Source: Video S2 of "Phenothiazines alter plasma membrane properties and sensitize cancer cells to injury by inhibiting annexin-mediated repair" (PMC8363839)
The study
The authors ask whether phenothiazine drugs, mainly trifluoperazine (TFP), affect plasma membrane repair and the annexin (ANXA) proteins involved in it. They use injured cancer cells, artificial membranes, atomic force microscopy and simulations.

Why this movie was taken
It is part of the cell-free experiments. No cells are filmed. A flat lipid bilayer patch (POPC/POPS, 9:1) with free edges lies on a continuous primary membrane on mica, as a model of membrane near a wound. It is stained with the membrane dye DiD (grey) and filmed by epifluorescence at 22 °C in calcium-containing buffer, before and after recombinant human ANXA2 is added with 15 µM TFP. A companion movie shows ANXA2 without TFP. Single panel, labelled "ANXA2 protein + TFP"; clock in min:s, 00:00 to 09:20; scale bar 50 µm. The moment of addition is not marked in the frames supplied, and whether every frame shows the DiD channel is not stated.

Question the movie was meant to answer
What happens to the shape, edges and area of the patch over time when ANXA2 is added with TFP?

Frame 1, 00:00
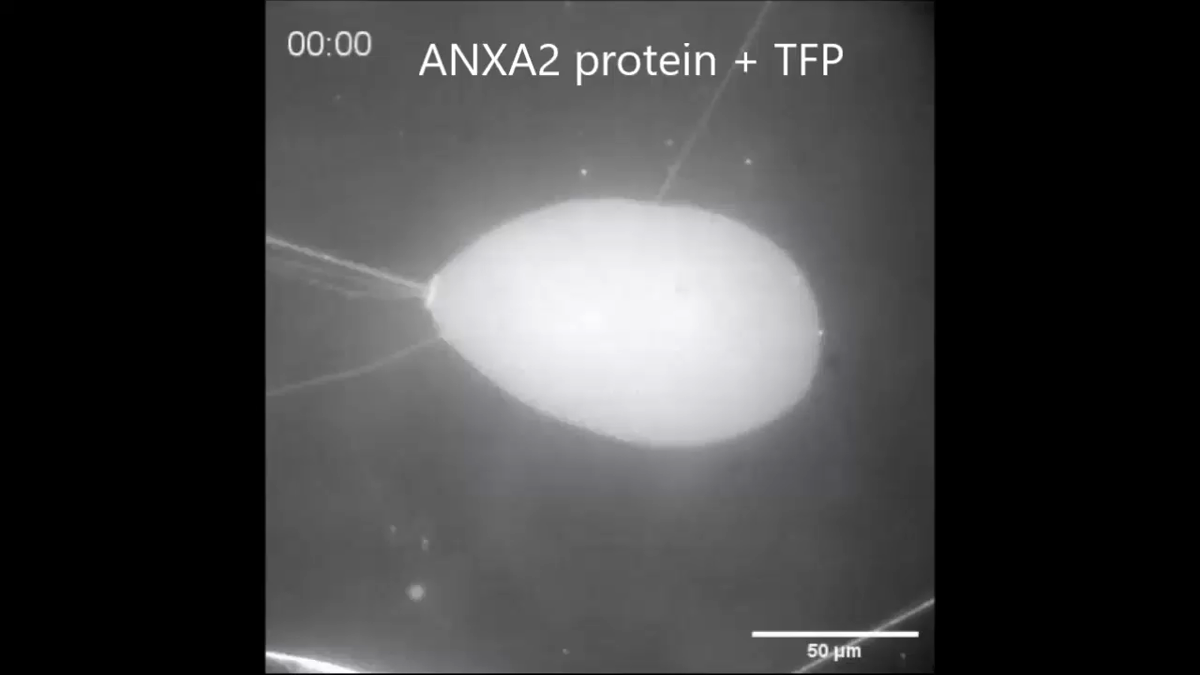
The system is a minimal stand-in for plasma membrane beside a wound: a second lipid bilayer with free edges resting on a continuous bilayer on mica. POPC makes up most of it, and the 10% POPS supplies negatively charged headgroups. Annexins bind such headgroups through bridging calcium ions, and a protein bound to one face can bend a membrane. The patch can lift, bleb, roll or slide, whereas the primary membrane is held by the mica. In earlier work on similar patches, each annexin had its own style: ANXA4 rolled the free edge up, while ANXA2 made round blebs grow from small defects inside the patch, drawing in lipid so that the edge retracted, with folds later [PMC6037701]. In cells, annexin-driven bending is thought to help shape the wound rim for closure. TFP, a cationic amphiphile, can insert among lipids and may alter ANXA2 binding or the membrane's response. The experiment asks whether blebbing and edge retraction still occur with both present.

At present the patch is spread, intact and roughly 120 by 75 µm. DiD is brighter here than in the surrounding primary membrane, as stacked bilayers should be. The smooth, convex border shows no rolling, scalloping or retraction, and the interior shows no obvious holes. Its narrow end carries a short bright bar where thin strands meet, probably folded lipid or tethers that pin the edge. This looks like the starting state, though protein could already be in the buffer.

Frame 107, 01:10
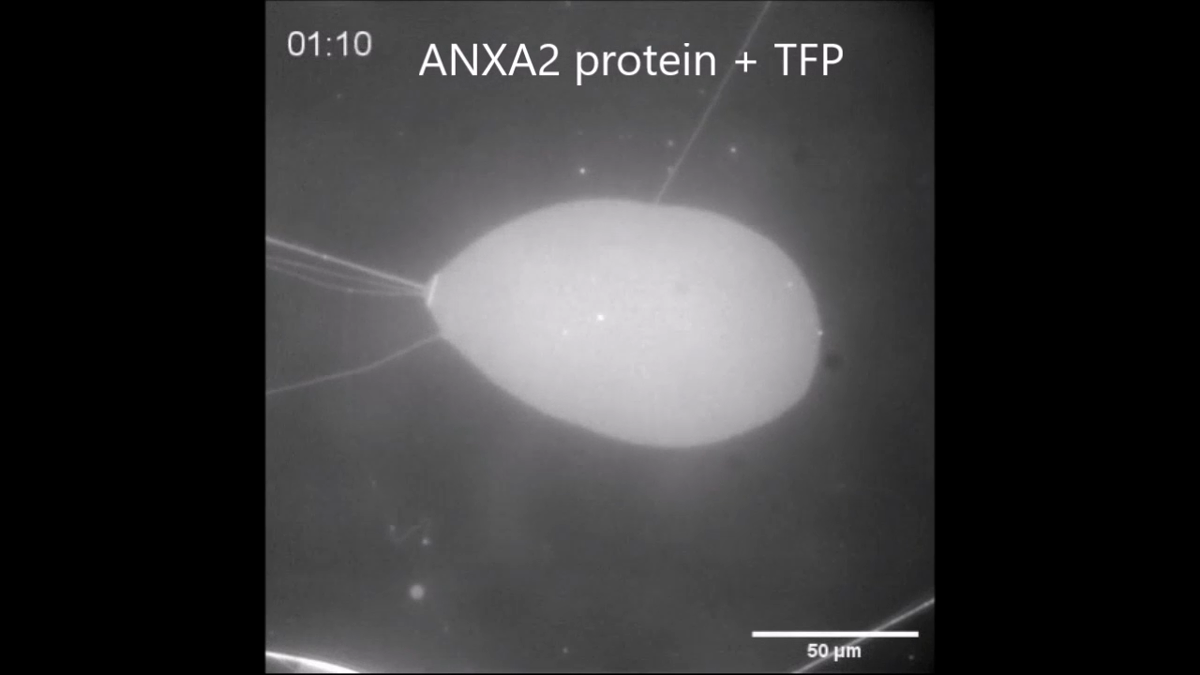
The patch keeps its free edge flat and in place through this first 70 seconds: its outline, the slight notch where the upper strand meets it and the attachments at the narrow end all hold position. No stretch of edge rolls, folds or retracts. Either ANXA2 has not yet reached the membrane in effective amounts, or it has bound without bending the edge. With the addition time unmarked, this cannot yet be credited to TFP.

DiD signal falls steadily over both the patch and the surrounding membrane. With no loss of area, that fits photobleaching better than loss of lipid, though dye quenching is possible. As the glare drops, small bright spots stand out within the patch, probably attached vesicles or lipid aggregates; the largest was already faintly visible at the start, so they are not clear evidence of new ANXA2-driven clustering. One particle outside the patch drifts about 6 µm while its neighbours stay put, suggesting a loosely held vesicle.

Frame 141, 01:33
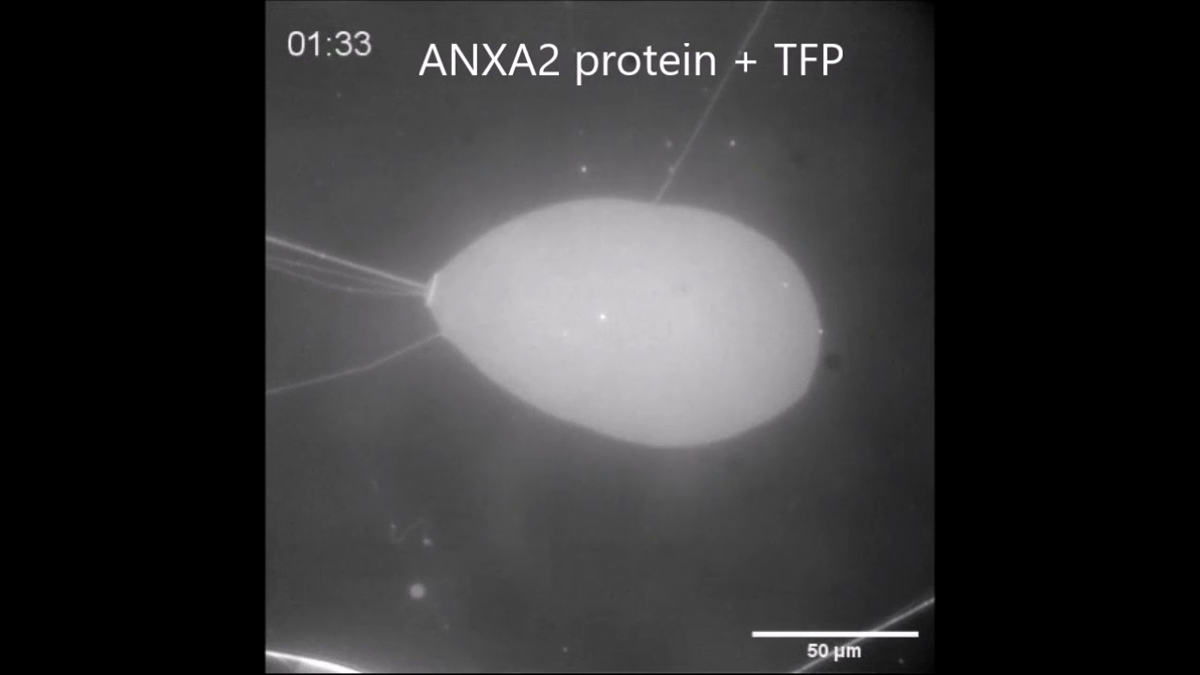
The patch still shows no clear remodelling of its free edge: it keeps its area, its attachments at the narrow end and its smooth rim, with no bright fold building up anywhere. The border on the lower side of the broad end may be slightly straighter and more angular, but the difference is too small to call retraction. The bilayer therefore remains adhered to the membrane below, and the movie still cannot tell absent ANXA2 from bound but non-bending ANXA2.

The brightest spot in the patch wobbles back and forth by about 2–3 µm without travelling away, while its faint neighbour stays put. That rules out stage drift and fits a vesicle or lipid aggregate held on a flexible tether and jostled by thermal motion or flow. DiD keeps dimming over both patch and surroundings, with no loss of area, which still favours photobleaching.

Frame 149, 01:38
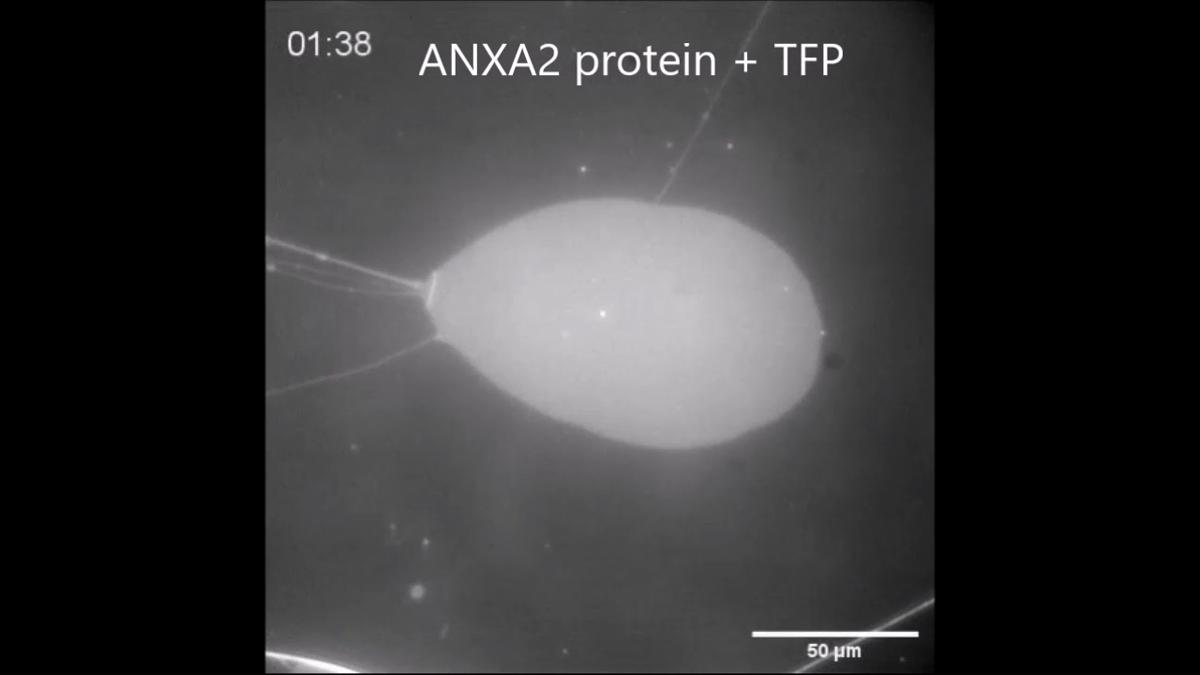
The first response appears just after a disturbance of the whole preparation, probably the moment when solution was added. At 01:34 the DiD signal, falling until then, jumps by about 4% over the patch and 11% over the surrounding membrane. By 01:38 the strands at the narrow end, which carried only faint beads at 01:33, show bright ones, and more specks stand out nearby. Lipid tubes can pearl this way when bound protein or an inserted amphiphile changes their tension or preferred curvature, so this may mark the arrival of ANXA2, TFP or both. The patch's central spot is no sharper than at 01:33, so refocusing alone is an unlikely cause, although flow could also swing strands or deliver vesicles.

The patch's free edge loosens subtly: its border looks slightly wavier, the lower attachment at the narrow end has moved outward by about 1–2 µm, and the area has grown by about 1%. That is the opposite of the retraction that accompanies ANXA2 blebbing in earlier work [PMC6037701]; TFP wedging between lipids and expanding the sheet is one possible, unproven cause. No edge folds or rolls.

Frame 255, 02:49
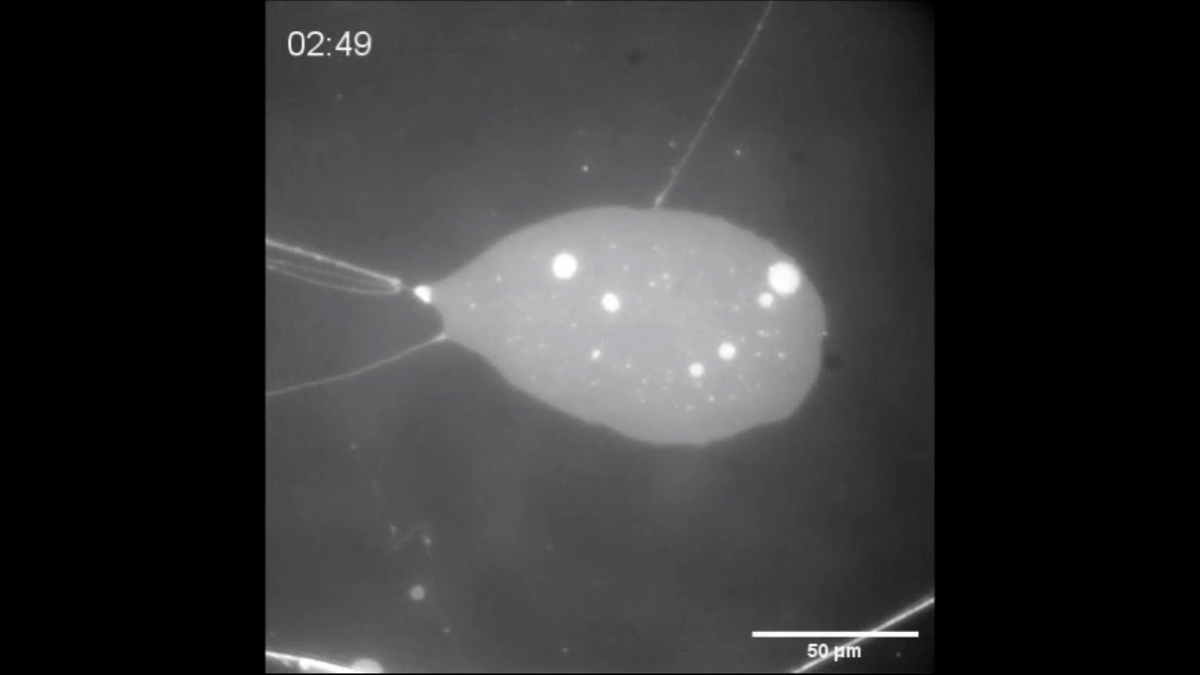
The patch now blebs: lipid gathers into round bodies that bulge out of the sheet, the style of response ANXA2 gave in earlier work, where blebs grew from small defects and drew in patch lipid [PMC6037701]. Before that, until about 02:02, the patch spreads very slightly, to about 2.5% above its starting area. Its narrow end then lets go: by 02:13 the bright bar there has condensed into a compact knot, and the upper strands have largely separated from it. Two round bodies appear at about 02:22 and grow, the larger reaching about 10 µm; it arises beside the upper edge of the broad end, where a small spot already sat. The long-standing central spot swells in place too, more bodies follow, and small puncta spread through the sheet by 02:49. A similar dome rises from the neighbouring bright lipid, outside the patch.

As the bodies grow, the patch shrinks by roughly 9% in 36 seconds, its upper margin drawing in by about 3 µm. The loss, near 700 µm², is about what the five largest bodies would hold if they were spheres, so they probably take their lipid from the sheet. Bleb growth fits ANXA2 acting despite TFP, although bound protein is not visible and TFP alone might also make a sheet bud. The small outward shift noted at 01:38 has reversed.

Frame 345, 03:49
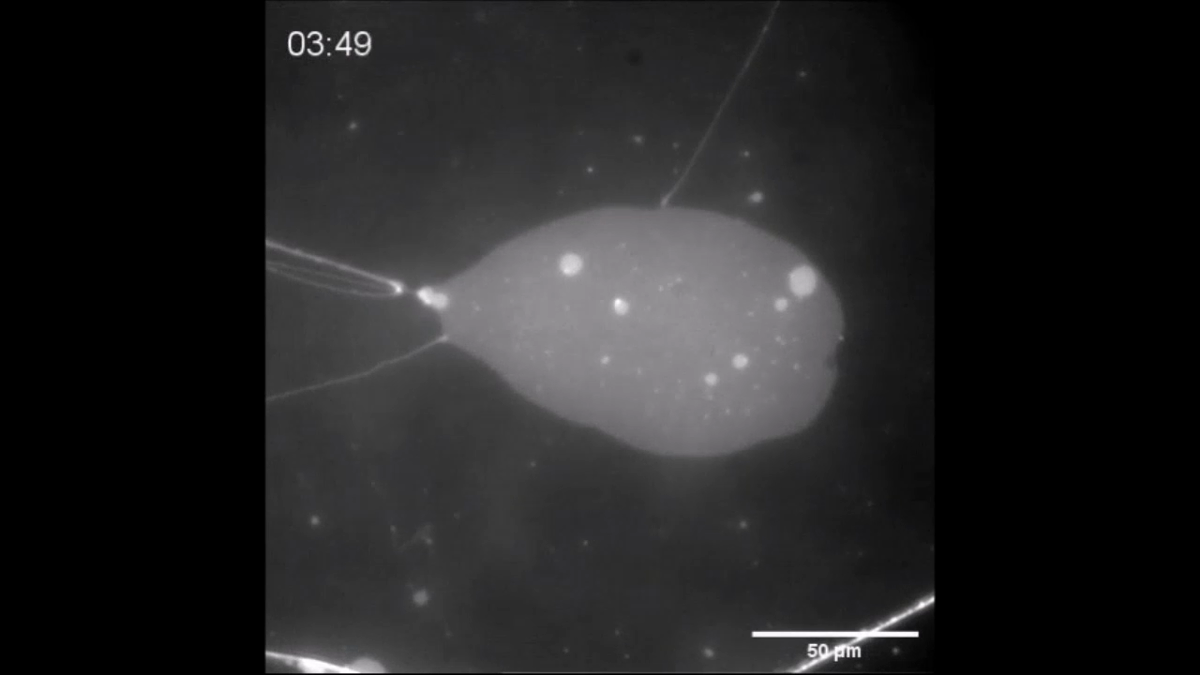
The patch has switched from shrinking to spreading. Its free edge stays flat and advances steadily, by about 5–6 µm at the broad end and 2–3 µm along the lower side, while the narrow end barely moves; its area grows by about 10%, regaining what it lost to the blebs. Embedded bodies shift most near the broad end, so the sheet is stretching rather than just sliding. Nearby membrane spots shift about 1–2.5 µm, so part of the movement is not the patch's own. This revives the lateral expansion I had discounted at 02:49, and is the reverse of the edge retraction that goes with ANXA2 blebbing in earlier work [PMC6037701].

TFP wedging among lipids could enlarge and soften the sheet; lipid returning from the blebs could also contribute. They have stopped growing and look slightly smaller and dimmer, though bleaching and less glare would do the same. The edge is reaching a fixed dark spot that was there before it arrived, so the apparent notch may be that spot overlapping the rim.

Lipid elsewhere goes on gathering. The knot at the narrow end lengthens into two lobes, bright spots on the surrounding membrane roughly double in number, and a separate lipid border outside the patch, smooth until now, becomes beaded from about 03:27. The patch's edge neither scallops nor folds.

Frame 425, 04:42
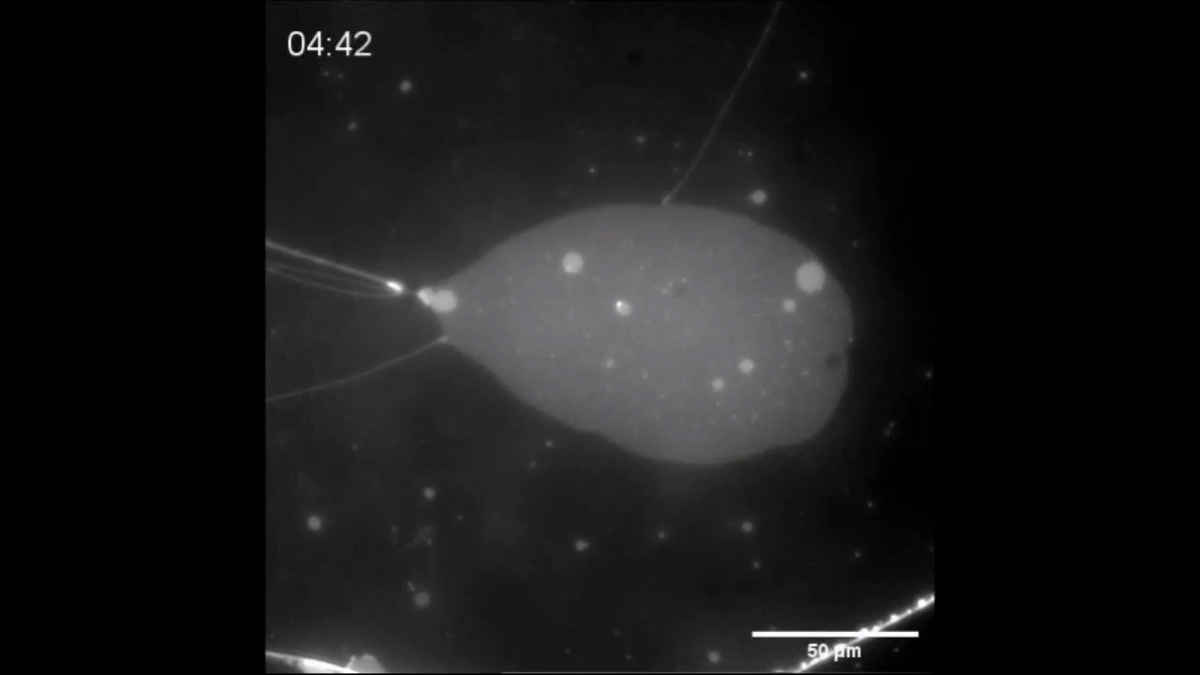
The patch keeps spreading as a flat sheet, stretching away from its pinned narrow end. Its free edge advances about 3 µm at the broad end and 2 µm along the lower side, slower than before, giving roughly 8% more area. Embedded bodies move further the farther they lie from the narrow end, while most nearby membrane spots shift under 1 µm, so drift cannot explain it.

The edge passes over the fixed dark spot. The membrane there stays far brighter than the primary membrane beyond the rim and is dimmed by about the same fraction as before the patch arrived, so the sheet has covered the spot and not closed around a hole. It may be a local feature below or a shadow in the optics.

The largest body keeps its size as it dims, weakening my suggestion at 03:49 that bodies were shrinking and returning lipid. The inner lobe of the narrow-end knot even swells to about 8 µm. TFP insertion or fusion of vesicles could supply area instead. A few more round spots join those on the surrounding membrane, so they may be settling vesicles or local budding and not a free-edge response. No edge scallops, folds or rolls.

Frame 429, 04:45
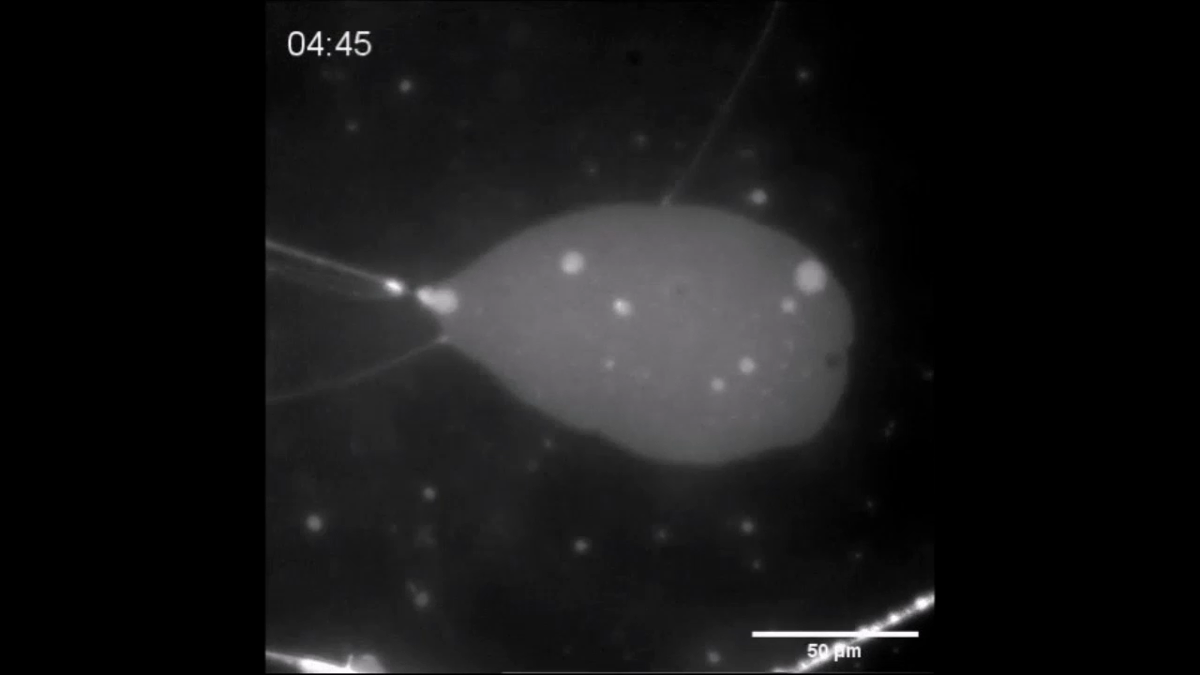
The patch does not visibly change over these three seconds. Its free edge stays flat, with no scalloping, rolling or retraction. Spreading at the previous pace would move the edge only about 0.15 µm, too little to see, so this does not show that expansion has stopped.

The small puncta fade and blur together in the patch and on the surrounding membrane, and the thin strands soften too, which indicates a focus shift rather than lipid aggregates dissolving or fusing back into the sheet. The large round bodies keep their size and position and stay fairly distinct. That would fit blebs standing taller above the membrane than the puncta, if focus moved upward, but the direction is unknown. The two lobes at the narrow end look less separate for the same reason, so their merging cannot be claimed.

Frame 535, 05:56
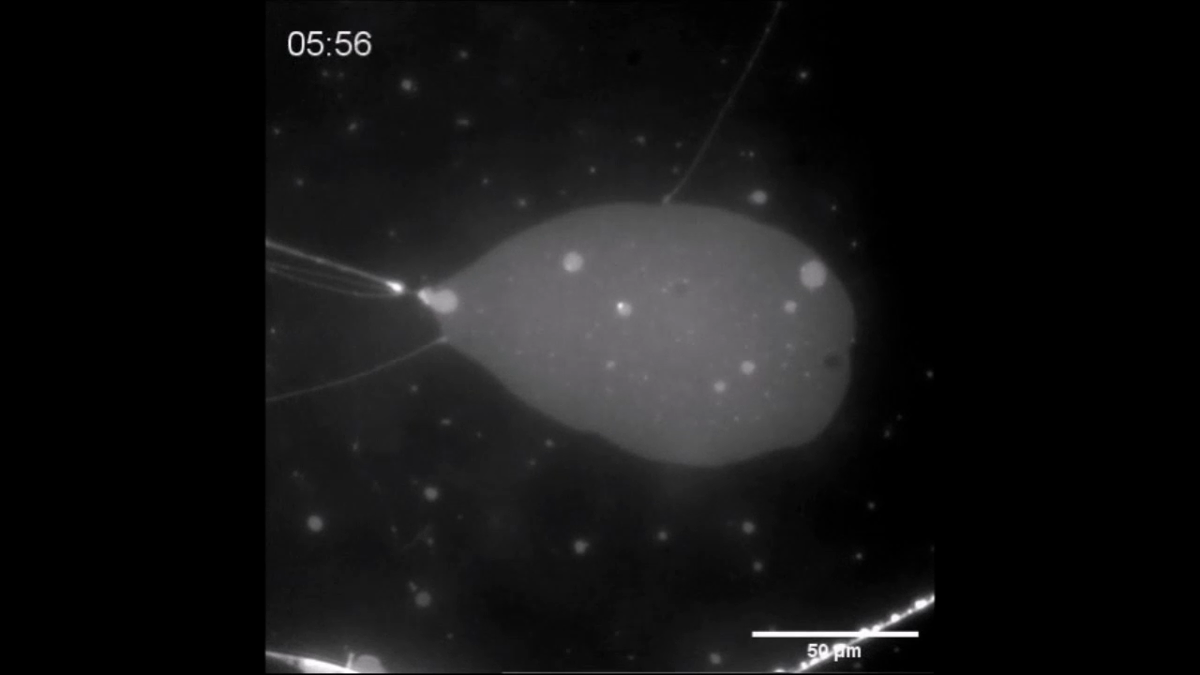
The patch is nearing a plateau, with its free edge still flat. Over 71 seconds the edge advances only about 0.5 µm at the broad end and lower side, far slower than before, and its area grows by under 2%. Embedded bodies shift outward by up to 1 µm, barely more than the nearby membrane spots, so any remaining stretch is small. Spreading probably stops when the lipid or inserted TFP driving it runs short, or when edge tension and friction with the membrane below balance it.

The puncta return in place within about 11 seconds, in the patch and around it, confirming that they had only gone out of focus. The central body again resolves into a small bright cap on a dimmer sphere, as if an aggregate or fold sits on a bleb. The large bodies neither grow nor flatten, and the narrow-end knot keeps its two lobes, so lipid exchange with the sheet appears slow. The blebs thus persist without drawing the edge inward, unlike the continuing retraction ANXA2 caused in earlier work [PMC6037701], though bound protein remains unseen.

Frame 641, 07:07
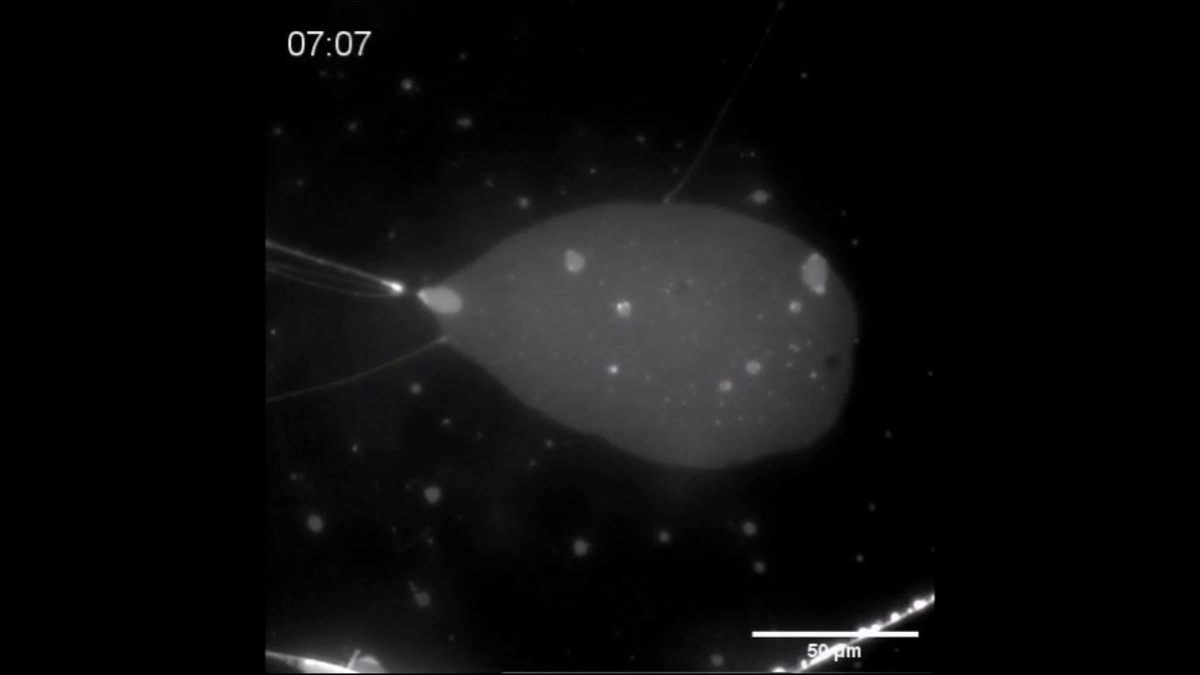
The lipid bodies change shape while the patch spreads only a little further. The largest, near the broad end, stays round until about 06:18, then tapers and stretches from about 9 µm to 12 µm long, with a small bright spot at one tip. The body toward the narrow end becomes irregular, and the two lobes of the narrow-end knot round into one smooth ellipse, probably by merging. Several smaller bodies grow brighter although the sheet around them dims, so they are probably still gathering lipid or folding on themselves. Blebs that deform like this are probably soft and under low tension. Crumpling or folding would fit ANXA2, whose folds followed the blebs by minutes in earlier work [PMC6037701]; TFP softening the lipid, flow or adhesion could also contribute. The bodies are less static than I suggested at 05:56.

The patch's free edge stays flat and advances about 1 µm at the broad end, adding some 2% to the area. Several embedded bodies in the broad half still move outward about 1.5–2 µm while the surrounding membrane shifts only about 0.2 µm, so lipid inside the sheet has not settled. No edge rolls, scallops or retracts.

